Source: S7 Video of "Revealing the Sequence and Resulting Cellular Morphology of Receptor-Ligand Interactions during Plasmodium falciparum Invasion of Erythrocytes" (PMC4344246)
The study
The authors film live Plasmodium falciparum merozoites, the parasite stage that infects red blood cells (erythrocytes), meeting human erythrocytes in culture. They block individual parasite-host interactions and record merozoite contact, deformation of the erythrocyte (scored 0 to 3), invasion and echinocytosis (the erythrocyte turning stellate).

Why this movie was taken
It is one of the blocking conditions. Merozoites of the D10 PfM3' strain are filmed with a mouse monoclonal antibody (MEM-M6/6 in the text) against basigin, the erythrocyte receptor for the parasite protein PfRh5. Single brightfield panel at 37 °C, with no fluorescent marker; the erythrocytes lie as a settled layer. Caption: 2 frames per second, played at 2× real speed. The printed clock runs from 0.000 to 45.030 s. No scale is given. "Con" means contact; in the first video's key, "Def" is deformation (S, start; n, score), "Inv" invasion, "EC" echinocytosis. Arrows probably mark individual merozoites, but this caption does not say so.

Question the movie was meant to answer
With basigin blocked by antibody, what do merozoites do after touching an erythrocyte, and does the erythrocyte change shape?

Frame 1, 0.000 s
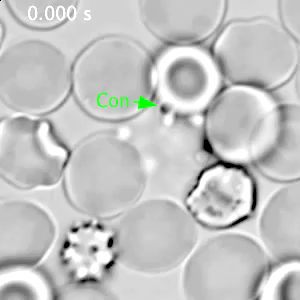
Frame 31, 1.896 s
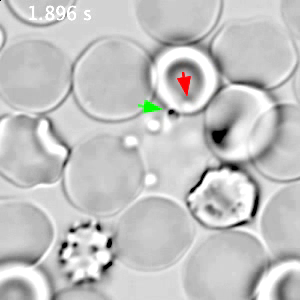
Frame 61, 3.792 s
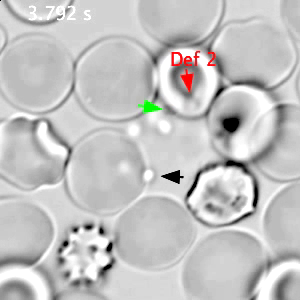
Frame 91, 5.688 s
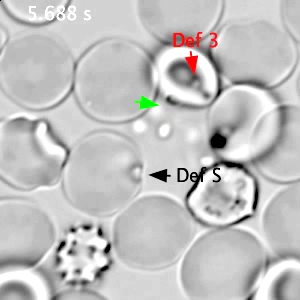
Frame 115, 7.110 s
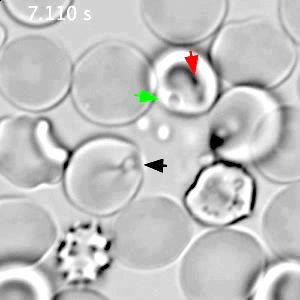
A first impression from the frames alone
The dark 'pit' may be one mobile object that leaves the cell, not a membrane fold. Seen: a very dark body starts in the gap at the cell's edge, lies within the outline, returns to the margin and lies outside it from about 9.5 to 13.7 s, is within the outline again from about 15 to 19 s, blurs at about 22 s, and a dense spot appears at the contact with the cup-shaped cell from 24 to 33 s. From about 34 s that spot becomes a shadow along the contact, and in frames from about 40 s a soft dark blur lies in open medium beside the two cells. A membrane fold should not end up in the medium. Inference: it could be the schizont's residual pigment body, moving under or between cells and leaving focus. If so, part of the adjoining cell's apparent strain is an object pressed against it. The links across the blurred intervals are not proven, and some dark patches could be focusing effects where cells meet.

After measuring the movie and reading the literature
Dark 'pit' is the parasite's leftover pigment ball
In this movie the black patch that looks like a pit in one red blood cell is most likely the ball of waste pigment left when the parent parasite burst, because it slips across the cell's edge and back, as a known pigment ball does in one of five other movies opened.

What is untested comes first. No polarised light or focus stack exists here, the rupture is not in the clip, and nothing measures force on the cell. So pigment, height and pressure are inferred, and the case is one cell in one movie.

When a malaria schizont bursts it frees merozoites and one leftover, the digestive vacuole full of black haemozoin. The first reader asked whether a black 'pit' in an erythrocyte of the anti-basigin movie is that leftover and not a fold of membrane. It probably is, which makes the finding ordinary.

I followed the darkest patch through 96 distinct images. It starts beside the cell, lies within its outline, moves to the margin at about 10 s, and goes back within the outline at 15 s. Against a fixed circle it is 69-100% outside in 10 of 10 images at 10.6-14.8 s. With the circle three pixels wider only 34-60% is outside, so it straddles the edge and is not shown to be free. A pit that crosses the margin both ways is hard to imagine, but the test is not perfect.

Later the chain weakens. The body blurs, sharpens at 20.4-21.3 s, blurs, and then a black spot stands 14 pixels away at the contact with the cup-shaped cell. After 33 s it spreads as a shadow. In 5 of 5 images at 43-45 s a soft patch in the medium is 27-38 grey levels darker than its mirror, but its dip below the rim is only 2-15 levels and the mirror dips too. I give that last link 0.6.

Two control movies carry most of the identity. In S5 the pigment is seen in the schizont, leaves, becomes a smudge at a cell's edge and returns as a black ball. In S1 it is followed from schizont to free ball, turning grey and black in turn. A ball follows a pigmented schizont in 3 of 5 opened movies; the smudge-and-return is clear in only 1 of 5.

The reader's stronger inference, that the object strains the cell, is not supported: overlap does not prove pressure. In 3 of 96 images a separate dark patch lies in the cell while the contact feature remains; its cause is unknown.

The paper's text that I read, Figs 2, 3, 5 and S2 Table do not mention the body, and no arrow marks this cell. The free pigment vacuole at release sites is in print (PMC1885441). What remains is a small caution about pits scored by eye.

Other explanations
(1) Membrane fold or pit for the early feature: 0.06. For: the body straddles the margin under a 3 px wider outline, and merozoites lie beside it; dark patches that are not the contact spot do arise in this cell in 3 of 96 images. Against: it crosses the margin and is mostly outside in 10 of 10 images.
(2) Two unrelated dark features, the body to about 23.7 s and a contact shadow afterwards: 0.17. For: dark wedges occur at other contacts; the link is a 14 px step across a smudge. Against: no second body is seen and the spot precedes the 25.6 s focus change.
(3) Late blur is rim shadow, or an out-of-focus merozoite: 0.35. For: shallow dip, weaker dips in the mirror, 0 of 5 separate at 38.9-42.6 s. Against: 5 of 5 late images darker than the mirror by 27-38.
(4) Body inside the erythrocyte: 0.02; it crosses the margin within about 0.5 s both ways.
(5) Display artefact: does not explain motion; clipping does exaggerate blackness.

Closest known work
Nearest opened: PMC1885441 (passages): each P. falciparum release site holds separated parasites, a single digestive vacuole with haemozoin and membrane fragments. Same: one free pigment vacuole per burst cell, by light microscopy. Differs: a settled footprint scored after release, not followed at neighbouring cells. PMC10101031 (listing only): abstract says bursts release food vacuoles containing hemozoin, P. berghei. PMC4344246 (source, opened): the body is in the movies, not in the text read. Left as new: only that it can look like a pit in a neighbouring cell, a caution about reading one movie. Five searches, read as listings, showed no paper on that point.

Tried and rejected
Whole-window darkest pixel: caught labels and the crenated cell. Patch area as body size: changes with focus and clipping. Speed comparison with S1/S5: different frame rates, broken tracks. Patch-minus-mirror gap of 20 as a detector of the late blur: fires in 18 of 72 earlier images, so dropped. Withdrawn from my first version: 97 images (96 is correct), 'just outside the cell' (it straddles the edge under a wider outline), the wording that the late blur is clearly separate, and the statement that merozoites deform this cell at 27.5-28.0 and 38.3 s (the patches are seen, their cause is not).

